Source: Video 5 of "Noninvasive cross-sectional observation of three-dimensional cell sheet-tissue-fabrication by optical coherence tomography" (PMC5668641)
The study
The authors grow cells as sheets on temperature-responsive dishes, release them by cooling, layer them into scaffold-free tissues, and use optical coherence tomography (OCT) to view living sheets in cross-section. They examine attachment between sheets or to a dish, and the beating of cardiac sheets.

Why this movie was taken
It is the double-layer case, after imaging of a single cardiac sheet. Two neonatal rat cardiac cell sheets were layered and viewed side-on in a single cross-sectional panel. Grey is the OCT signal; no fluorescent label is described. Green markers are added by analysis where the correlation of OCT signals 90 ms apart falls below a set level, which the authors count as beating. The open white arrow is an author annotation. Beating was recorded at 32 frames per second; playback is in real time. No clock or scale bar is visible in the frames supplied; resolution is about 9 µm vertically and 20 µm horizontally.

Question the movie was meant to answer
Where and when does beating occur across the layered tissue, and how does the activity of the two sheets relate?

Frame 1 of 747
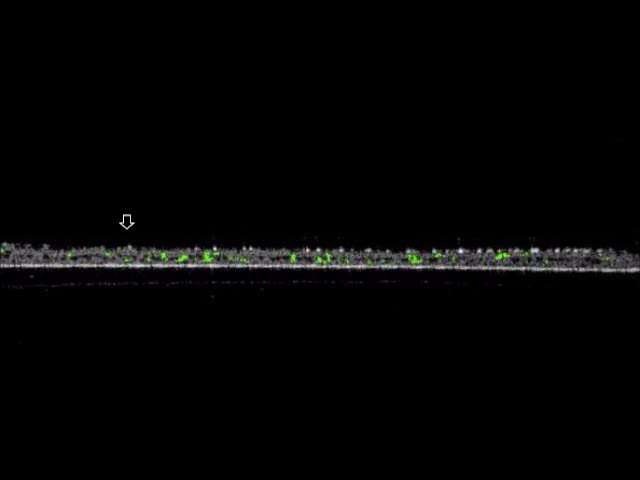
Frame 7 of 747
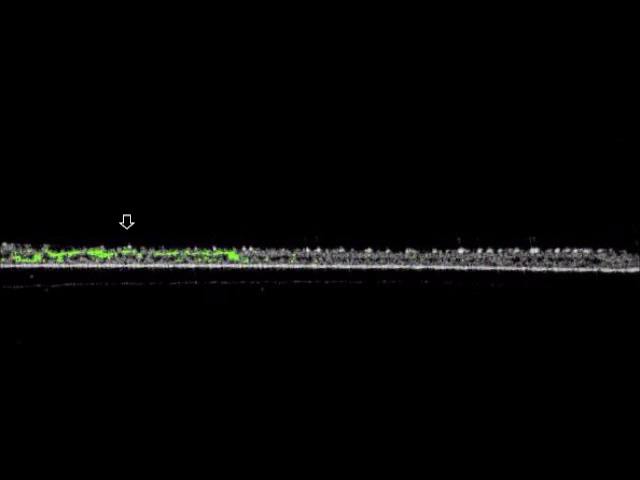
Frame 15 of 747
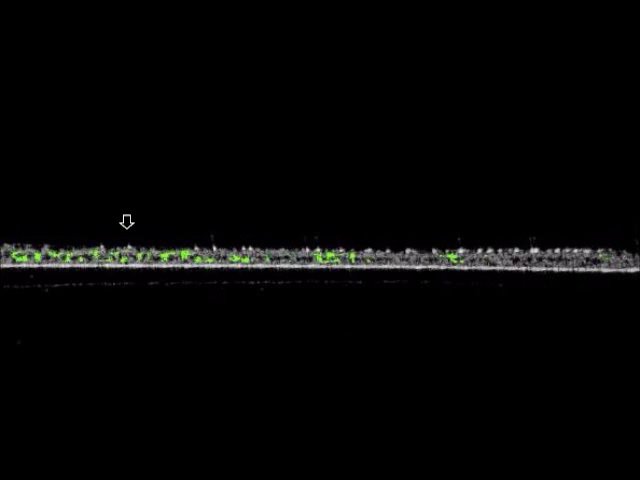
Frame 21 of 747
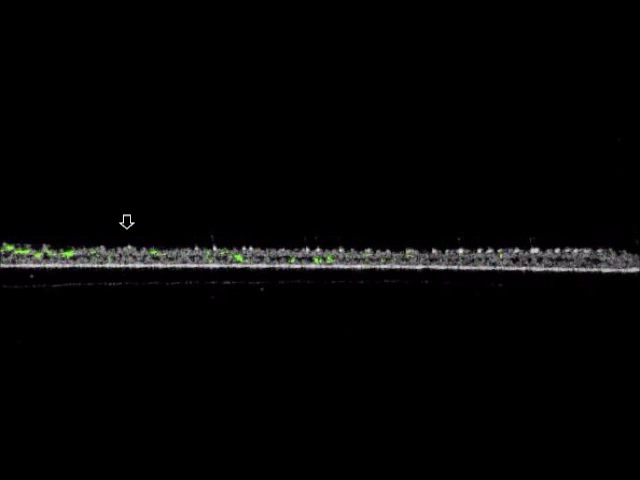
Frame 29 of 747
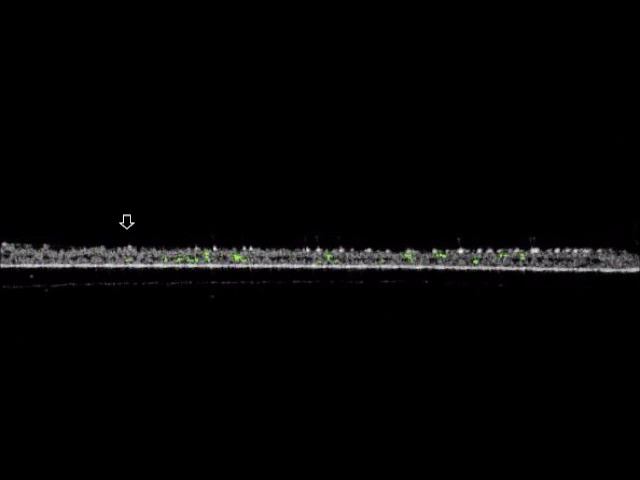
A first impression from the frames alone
A narrow moving patch crosses the far half so slowly that two successive beats may be travelling there at once. Seen: the far half seldom moves as a band. Usually one small patch is marked, and its place depends on beat phase. It lies at about 0.64 of the length as the inner near half fires (frames 86, 192, 661), 0.69 when the near end is active (64, 256, 363, 640), 0.71 slightly later (15, 342, 533), 0.77 during late near-end motion (214, 597, 405) and 0.79 around rest or onset (299, 519, 661). Frames 1 and 661 show the 0.64 and 0.79 patches together, as expected if a new event enters while the previous one is still crossing. Established: healthy cardiac monolayers usually conduct much faster than a crossing that takes a whole cycle would suggest, although this movie has no scale bar. Inference: candidates are very slow or tortuous conduction, a wavefront crossing the imaged plane obliquely, or a slow mechanical wave or fluid displacement along the seam. The path is assembled from different beats, so continuity is inferred.

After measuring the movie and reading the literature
A beat crawls through a heart-cell double layer
In one double-layered sheet of rat heart cells, motion crosses part of the far half so slowly that the crossing takes about one whole beat (at least one full cycle in 20 of 24 beats), so the next beat probably enters before the last has left, although the movie cannot prove that the same beat is followed all the way.

The first reader saw small patches in the far half of one double-layered rat cardiac sheet whose place depended on beat phase, and guessed that a beat might need a whole cycle to cross. The path was assembled from stills of different beats.

What could not be shown comes first. A test of whether the same beat's timing jitter passes from segment to segment found no link, so beat identity, and hence 'two beats at once', rests on phase continuity. The coincidence of the 0.64 and 0.79 patches, 31 frames against 16, is not significant once both signals' periodicity is allowed for. Whether one sheet or both carry the track cannot be decided, because rows at the dish line share it (18 of 24 beats). Electrical cause is untested: only motion is imaged.

What is seen is nevertheless clear. The green markers cluster at preferred spots with bare gaps, but they are a threshold. Local loss of correlation in the raw grey image fills the gaps and slides steadily from 0.63 to 0.81 of the length, the same in both halves of the movie and in odd and even beats. In that zone 24 of 24 beats prefer the slow slope and none the reverse. The fitted crossing lasts 0.84-1.26 cycles, at least one full cycle in 20 of 24. Shuffled columns never reached the score in 60 trials, and rows below the dish show it in 2 of 24. The near half shows almost no slope in 23, 23 and 24 of 24 beats. Upstream, at 0.54-0.66, only 14 of 24 beats follow the slope, so the link to the near half, and a total delay of 1.5 cycles, is inferred. Beyond 0.82 the averaged timing reverses, as if motion came in from the edge, but only 7 of 24 beats show it.

Slow effective conduction is the favoured explanation: about 2.5-3 mm/s if Fig. 4's scale applies, against 10-14 cm/s in good monolayers. An oblique section would make a wave look faster. Motion amplitude dips and then recovers along the track, which argues against passive pull but also allows separately driven segments.

In Video 4's single sheet all five waves take 0.77-1.22 cycles for the full width, and Fig. 4 already draws two active regions; near-cycle transit is therefore not new. What is left is its concentration in one zone of a layered sheet the paper calls apparently synchronous, without delay or speed. The nearest paper opened, PMC5343287, leaves velocity to future work. Whole-sheet voltage or calcium imaging, with and without blebbistatin, would decide.

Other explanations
1. Two or more separately driven segments, reached out of plane, whose phases line up. For: amplitude dips at x 360-400, phase steps near 360-380 and 427, 345-425 follows in only 14/24 beats, failed jitter link. Against: one slope fits across x 427 in 24/24 beats. Likelihood 25%; slowness within 430-520 (22/24) would survive.
2. Slow mechanical or fluid displacement along the seam. For: only motion is imaged; substrate-line rows share it (18/24). Against: amplitude does not decay along the track. Likelihood 15%; needs blebbistatin with dye, cannot be run here.
3. Fixed sites flashing by threshold, no motion between. For: marker clusters. Against: raw slope 24/24, permutation maximum below observed. 4%.
4. Contraction and relaxation bands mixed. Seen in Video 4 and the near half; could add one step but not a steady slope of 1.08 cycles. 5% as sole cause.
5. Codec or scan artefact. Common-mode removed; rows below the dish 2/24. 2%.
6. Oblique crossing of the plane: excluded as a cause of slowness by geometry.

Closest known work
Nearest: PMC5343287 (passages read), same group, stacked human iPS cardiac sheets by OCT with the same 0.09 s marker. Same: beat transmission in cross-section, initiation sites marked. Differs: human cells, no conduction velocity (named as future work), no slow zone in the passages read.
PMC6438583 (passage read): neonatal rat monolayers at 10-14 cm/s, twofold slower with 70% non-conducting cells; far faster.
PMC4452796 (passages read): local delays 0.15-0.66 s/cm, about 1.5-7 cm/s, with slow patches; several times faster, re-entrant.
PMC4201087 (review passages): strong uncoupling slows conduction yet keeps it safe; cites Rohr 1998, not opened.
PMC11351629 (opened): no usable speed found.
Left as new: a slow zone of one-cycle transit in one double-layered sheet described in its paper as apparently synchronous. Near-cycle transit itself is not new: Video 4 has it.

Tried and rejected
Onset-based phase reference missed one beat (residual 11.8 frames); replaced. Beat-interval lag test: suggestive at one site (x 430-446, +28 frames, r 0.72), uninformative elsewhere. Jitter link between segments: no same-beat link. Coincidence of the two patches as evidence: dropped after circular shifts (6.6%). Slope test without common-mode removal: biased to zero slope, e.g. at 380-520 only 16/24 and 8 near zero; repeated after removal. Assigning the track to one or both sheets: dropped, since substrate-line rows share it. Control rows above the tissue are empty and gave no usable fit. Absolute speed is provisional: speckle widths differ between movies. Video 3 not usable.

